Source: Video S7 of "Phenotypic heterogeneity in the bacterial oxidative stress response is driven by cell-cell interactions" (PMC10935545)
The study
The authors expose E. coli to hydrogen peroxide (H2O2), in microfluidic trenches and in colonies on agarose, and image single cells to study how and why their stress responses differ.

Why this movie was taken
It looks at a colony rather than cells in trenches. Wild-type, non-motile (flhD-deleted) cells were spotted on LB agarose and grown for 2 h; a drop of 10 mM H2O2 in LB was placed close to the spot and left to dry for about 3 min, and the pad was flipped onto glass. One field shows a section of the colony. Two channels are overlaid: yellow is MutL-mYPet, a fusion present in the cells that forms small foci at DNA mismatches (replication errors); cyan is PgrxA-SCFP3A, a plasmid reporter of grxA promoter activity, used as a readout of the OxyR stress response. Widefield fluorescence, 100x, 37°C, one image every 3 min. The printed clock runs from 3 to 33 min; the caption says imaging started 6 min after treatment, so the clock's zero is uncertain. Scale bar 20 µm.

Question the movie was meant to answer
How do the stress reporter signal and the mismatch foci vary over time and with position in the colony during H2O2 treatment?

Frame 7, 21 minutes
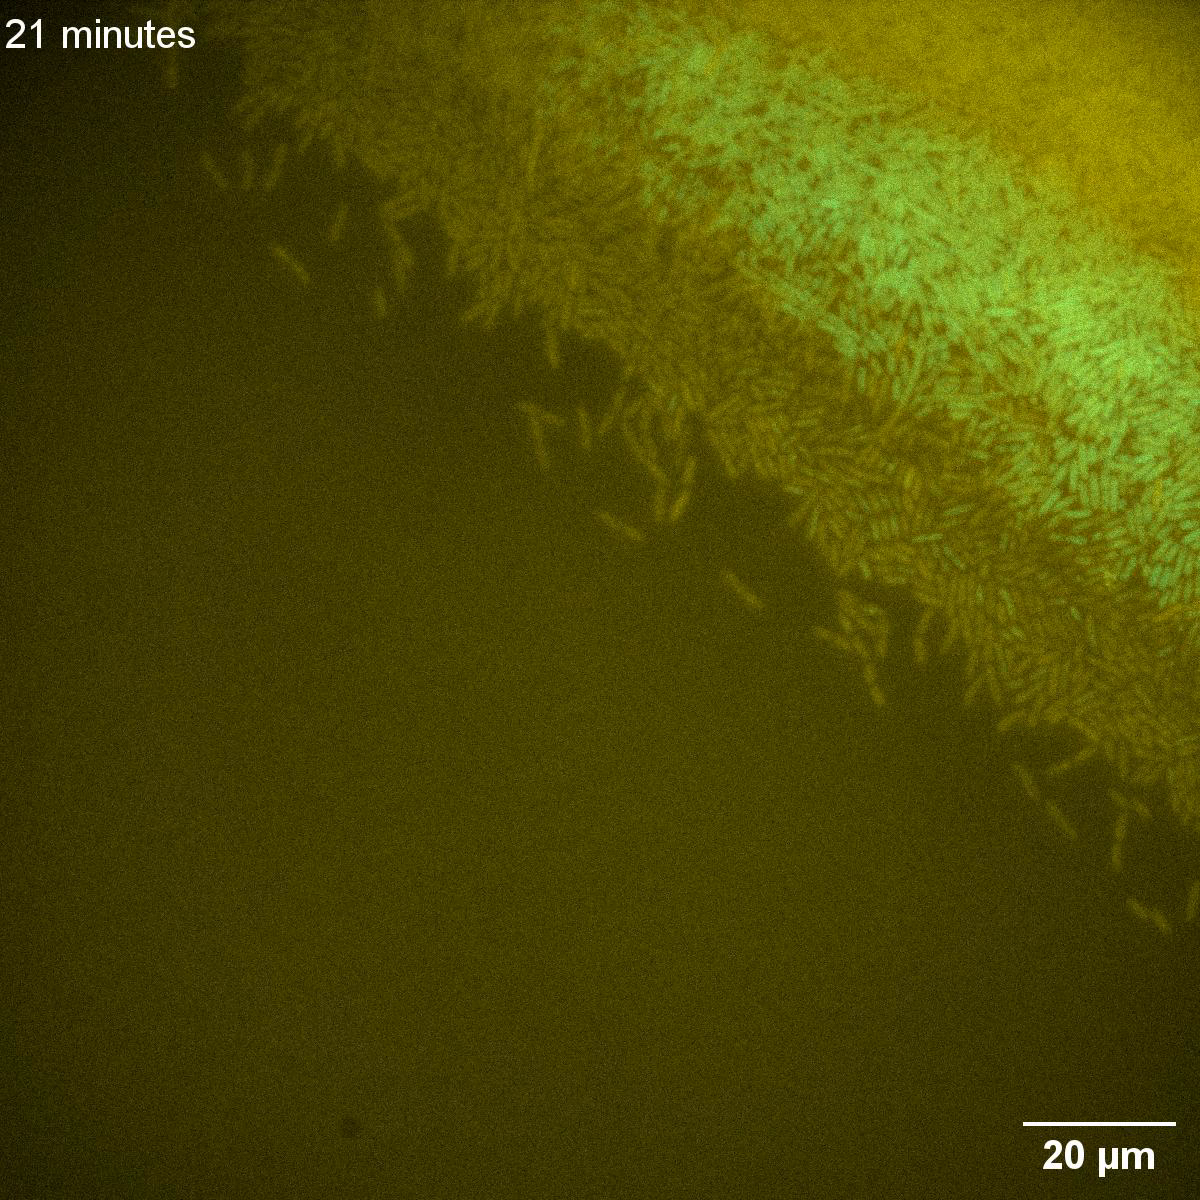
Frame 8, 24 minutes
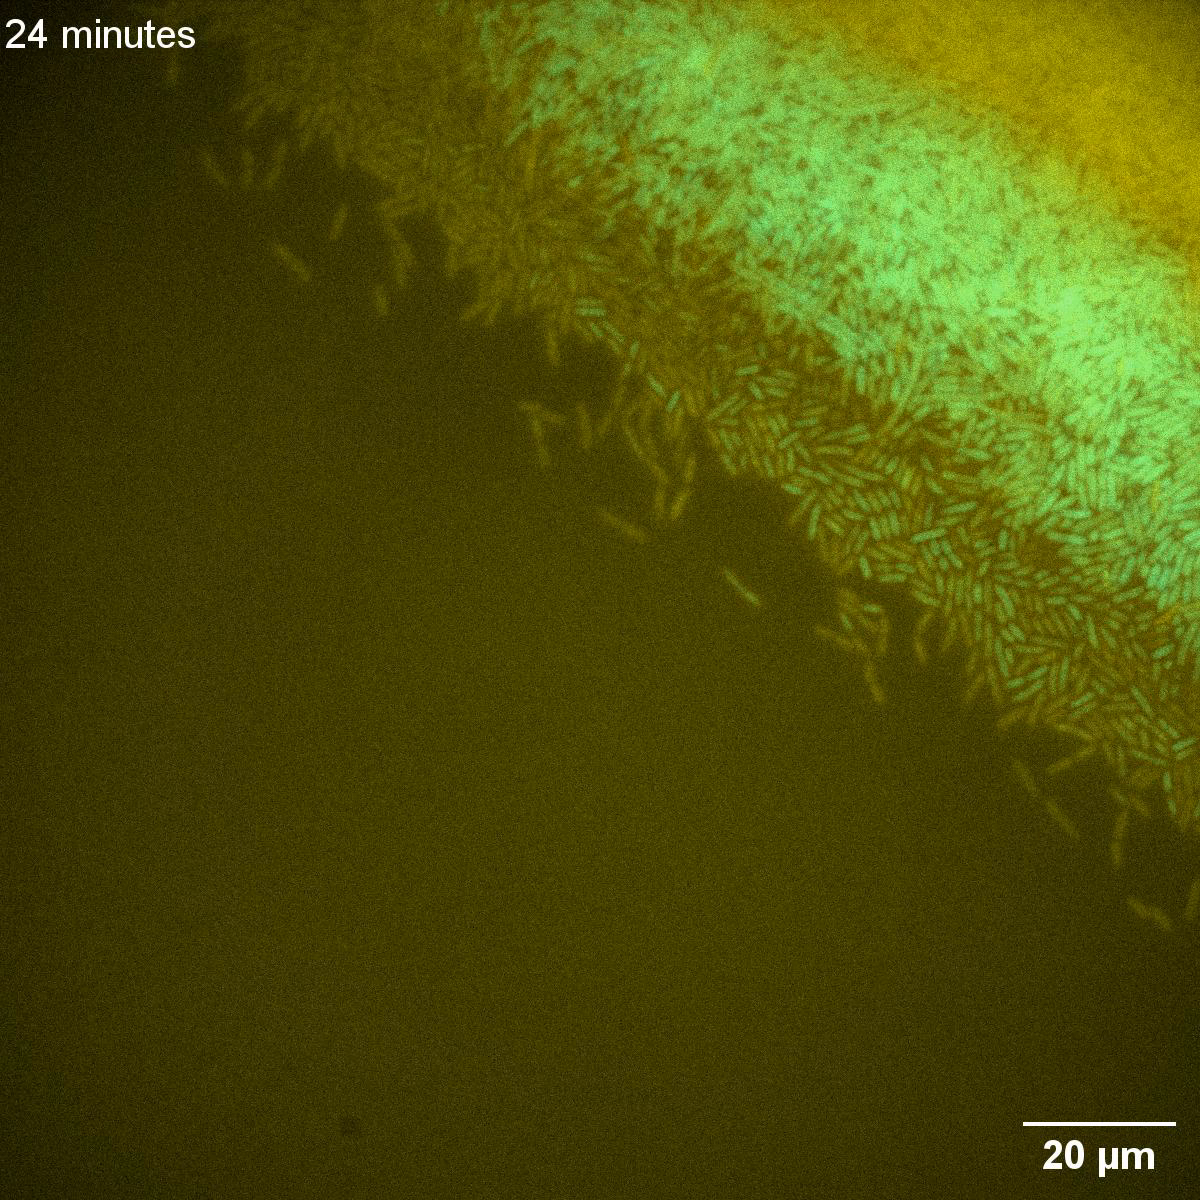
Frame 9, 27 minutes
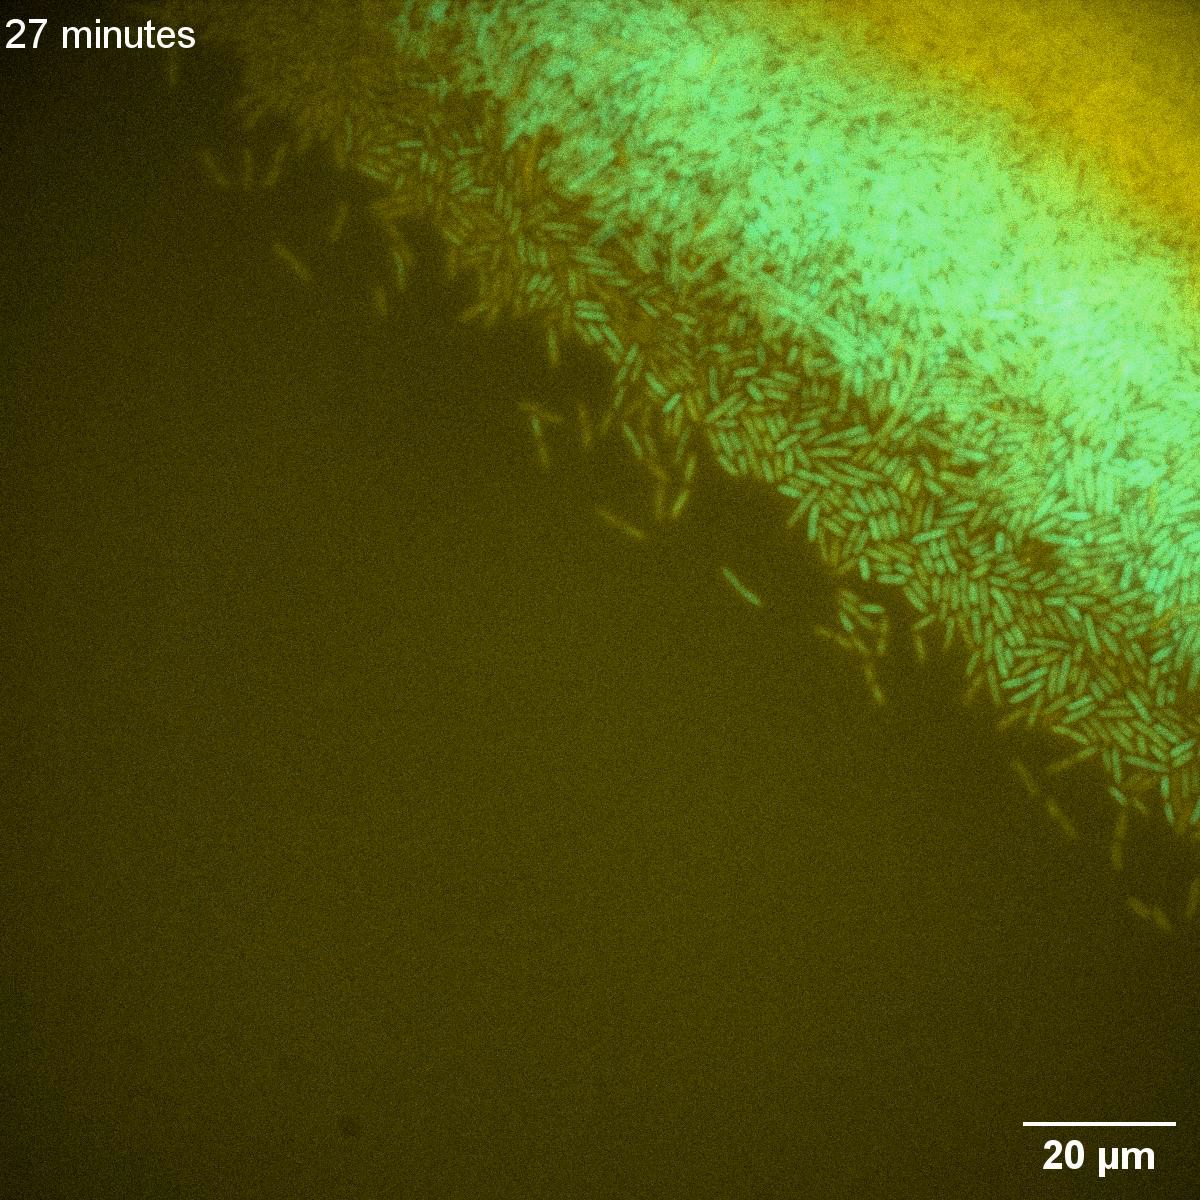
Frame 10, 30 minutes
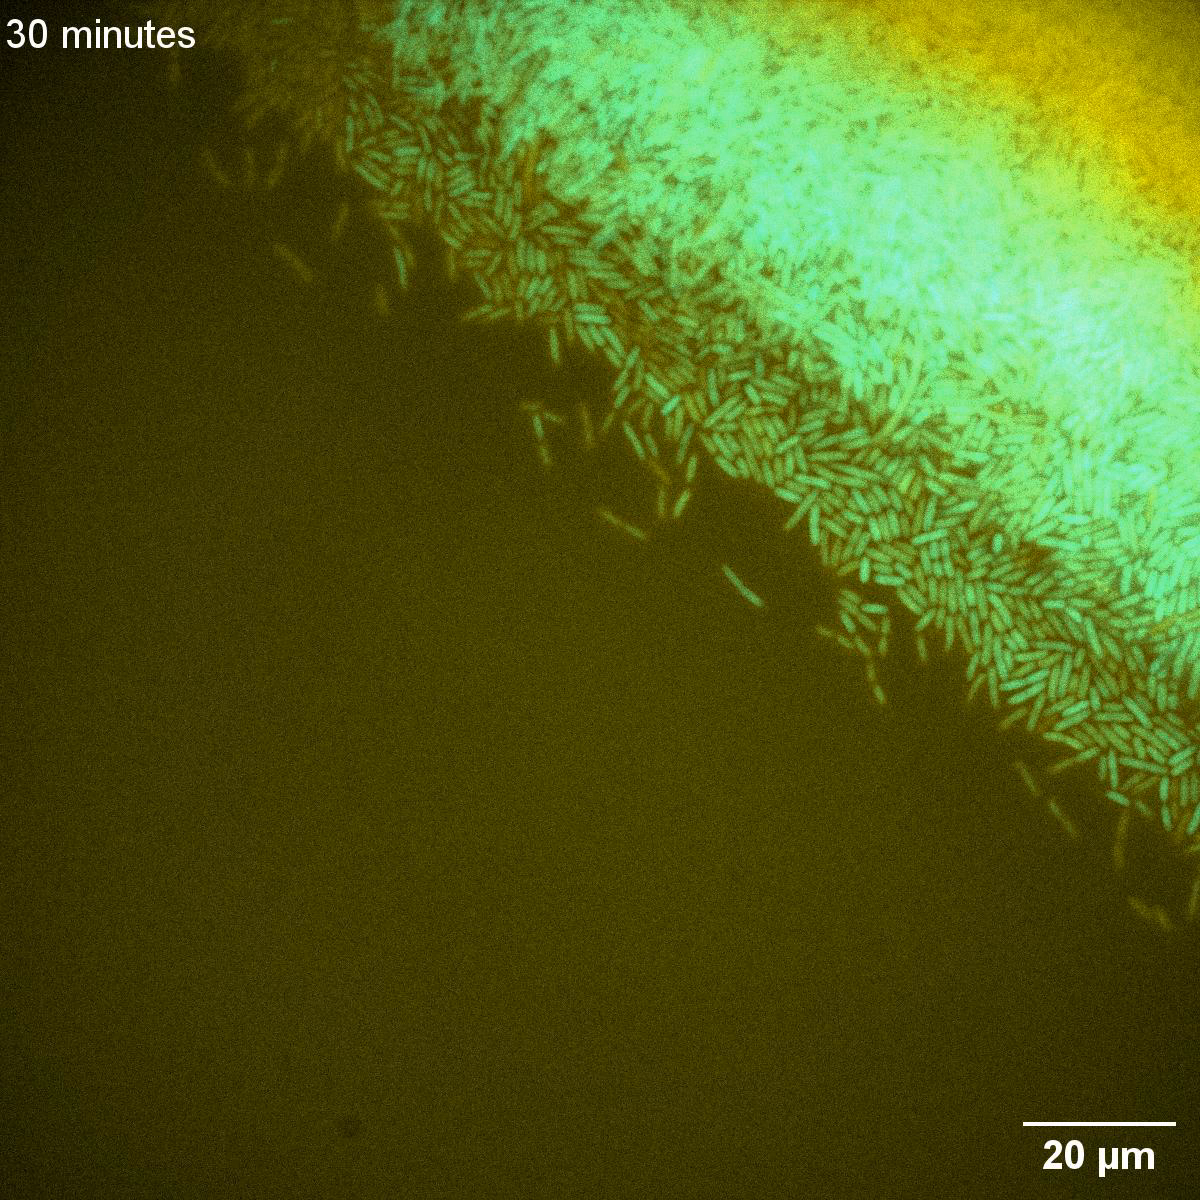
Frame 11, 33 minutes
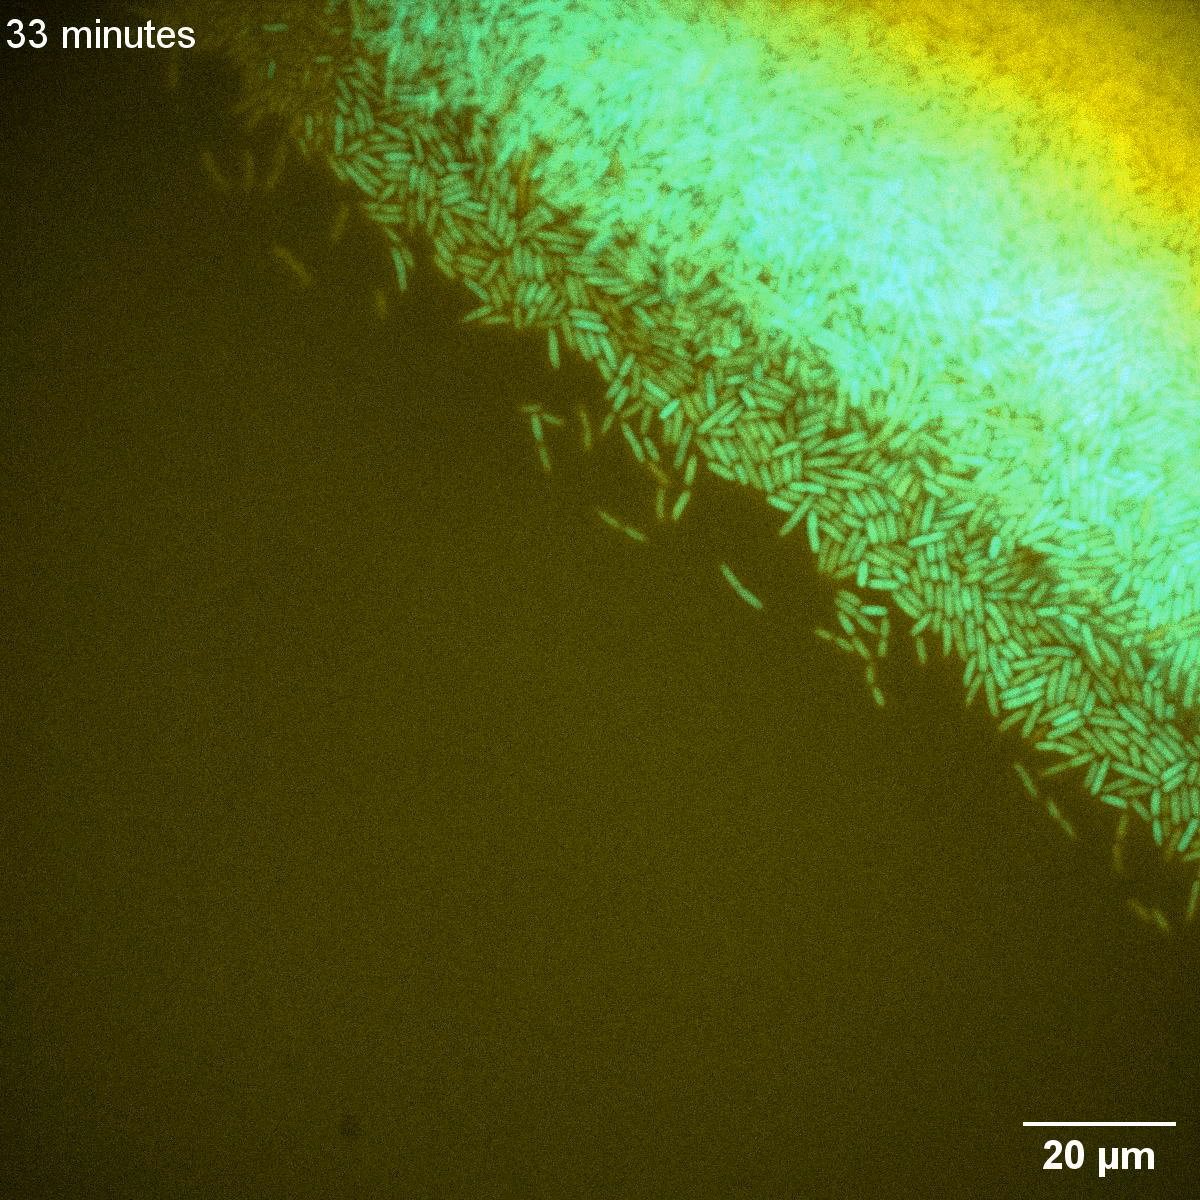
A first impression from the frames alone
The OxyR reporter switches on first in a subsurface band, not at the most exposed edge. Seen: PgrxA-SCFP3A is detectable at 18 min about 40-50 µm behind the rim and strong by 21 min in a band about 30-55 µm behind it. Most rim cells follow at 24-33 min, and most distant rods and the deepest cells stay dim. Order of response is therefore non-monotonic with presumed exposure. Known: high H2O2 slows translation and scavenging lowers local peroxide. Inference: the band had an intermediate dose, enough to oxidise OxyR without stalling reporter synthesis. The rim may be 'on' at the level of OxyR but silent in protein. Alternatives are stacking (more cells per pixel reach detection sooner), better nutrient state, or a different plasmid copy number in the band.

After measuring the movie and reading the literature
Peroxide reporter lights inner band before colony rim
In one colony treated with strong hydrogen peroxide, the stress reporter appeared first in a band about 40 micrometres inside and about 5 minutes later in the rim; why the rim is late was not tested, though slowed protein making in the hardest-hit cells fits best.

The cause was not tested: no mRNA, peroxide sensor, dose series or constitutive reporter is available in this movie, and there is only one colony field. What follows separates the order of events, which is seen, from the reason, which is inferred.

Seen. One would expect a colony to respond to peroxide from the outside in. Here the reporter appears first about 40 um behind the packed rim, at clock 18 min. All 41 of 41 blocks in the band start before the rim facing them, by a median of 4.8 min. At clock 21 none of 34 loose cells or small groups outside the rim is clearly on; most come on at 24-33 min and six never do. The deepest cells stay dark.

The band is also thicker, and thickness accounts for roughly a three-fold difference in brightness. It does not account for the delay: scaling without a lag fits seven times worse, and places with equal yellow signal still differ with depth.

Inferred. High peroxide is known in liquid culture to raise grxA mRNA while blocking GrxA protein. Cells at the rim may therefore be switched on but slow to make protein. Fitting this, 20 measured loose cells had a median length change of only 3%. In the 100 uM trench movie, the outermost stretch is dimmer than its neighbour in 22 of 25 trenches at 15 and 21 min and in only 3 of 25 at 54 min. That is a weaker relative of the colony pattern: slower, not silent.

Several results do not fit a plain dose order. Loose cells further out are not dimmer; their brightness follows position along the field instead. The latest packed layer lies 10-15 um in, not at the very edge. Movement of the packed cells does not separate growth from pushing. Spots suggesting early peroxide damage at the rim come from an unvalidated count. A different growth state at the rim remains a serious rival. I put the translation reading at about 50%.

The paper reports higher response at the edge. Its Fig 1F already shows the inner band, in what appears to be another field; Fig 7 concerns trenches only. The timing was not found in the passages read. The nearest paper for the mechanism is PMC6698664; what is new is the spatial order in one colony field.

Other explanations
1. Stacked cells crossing the detection floor sooner. Contributes about 3-fold in amplitude; as sole cause about 10%, because of the lag fit and matched-YFP difference. Not excluded fully: haze and uneven light make the YFP match imperfect.
2. Growth, nutrient or starting scavenging state differs between rim and interior. Untested; about 25%. It fits flat loose-cell length and the lack of distance dependence, and could act together with rival 1.
3. Peroxide arriving unevenly or from within or below. About 10%. The gradient along the field (at clock 24 rim mean 2.8 to 11.7) allows uneven dosing; spots at clock 3-6 argue against late arrival.
4. Oxygen-limited CFP maturation: could darken the deep zone, cannot put the rim last; about 2%.
5. Plasmid copy number: untestable here; about 3%.
Display artefacts: saturation <1% of pixels, only in frame 11; drift a few pixels, aligned before block timing.

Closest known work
Nearest for mechanism: PMC6698664 (passages opened). Same: high H2O2 raises OxyR-regulon mRNA, grxA included, but slows or stops its protein. Differs: bulk liquid, no space. Nearest for system: PMC10935545 (source, opened): same colony and reporter, edge-high amplitude, band visible in Fig 1F, no stated order of onset. PMC9827559 (passages): OxyR delay and mutation burst in trenches. PMC10447567 (opening of abstract only): biomass neutralises peroxide and protects deeper cells in a model. PMC11936032 (passages): antibiotic response in Pseudomonas biofilm, not peroxide. Left as new: the measured 5-min order, band before rim, in one colony field, and the early dimness of the outermost stretch in Video S1.

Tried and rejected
Rejected: zero-lag scaling of rim to band; 'further out is later' among loose cells; my first reading that Video S1 shows no reversal, based on bins mixing cells and empty space, overturned when the open end was located in each frame. The trench result depends on window choice: with mean intensity at 15 min 18 of 25, with 80th percentile 22 of 25. Automatic rim mask failed. Failed runs redone. Source text was opened in the first batch with the first pixel checks.

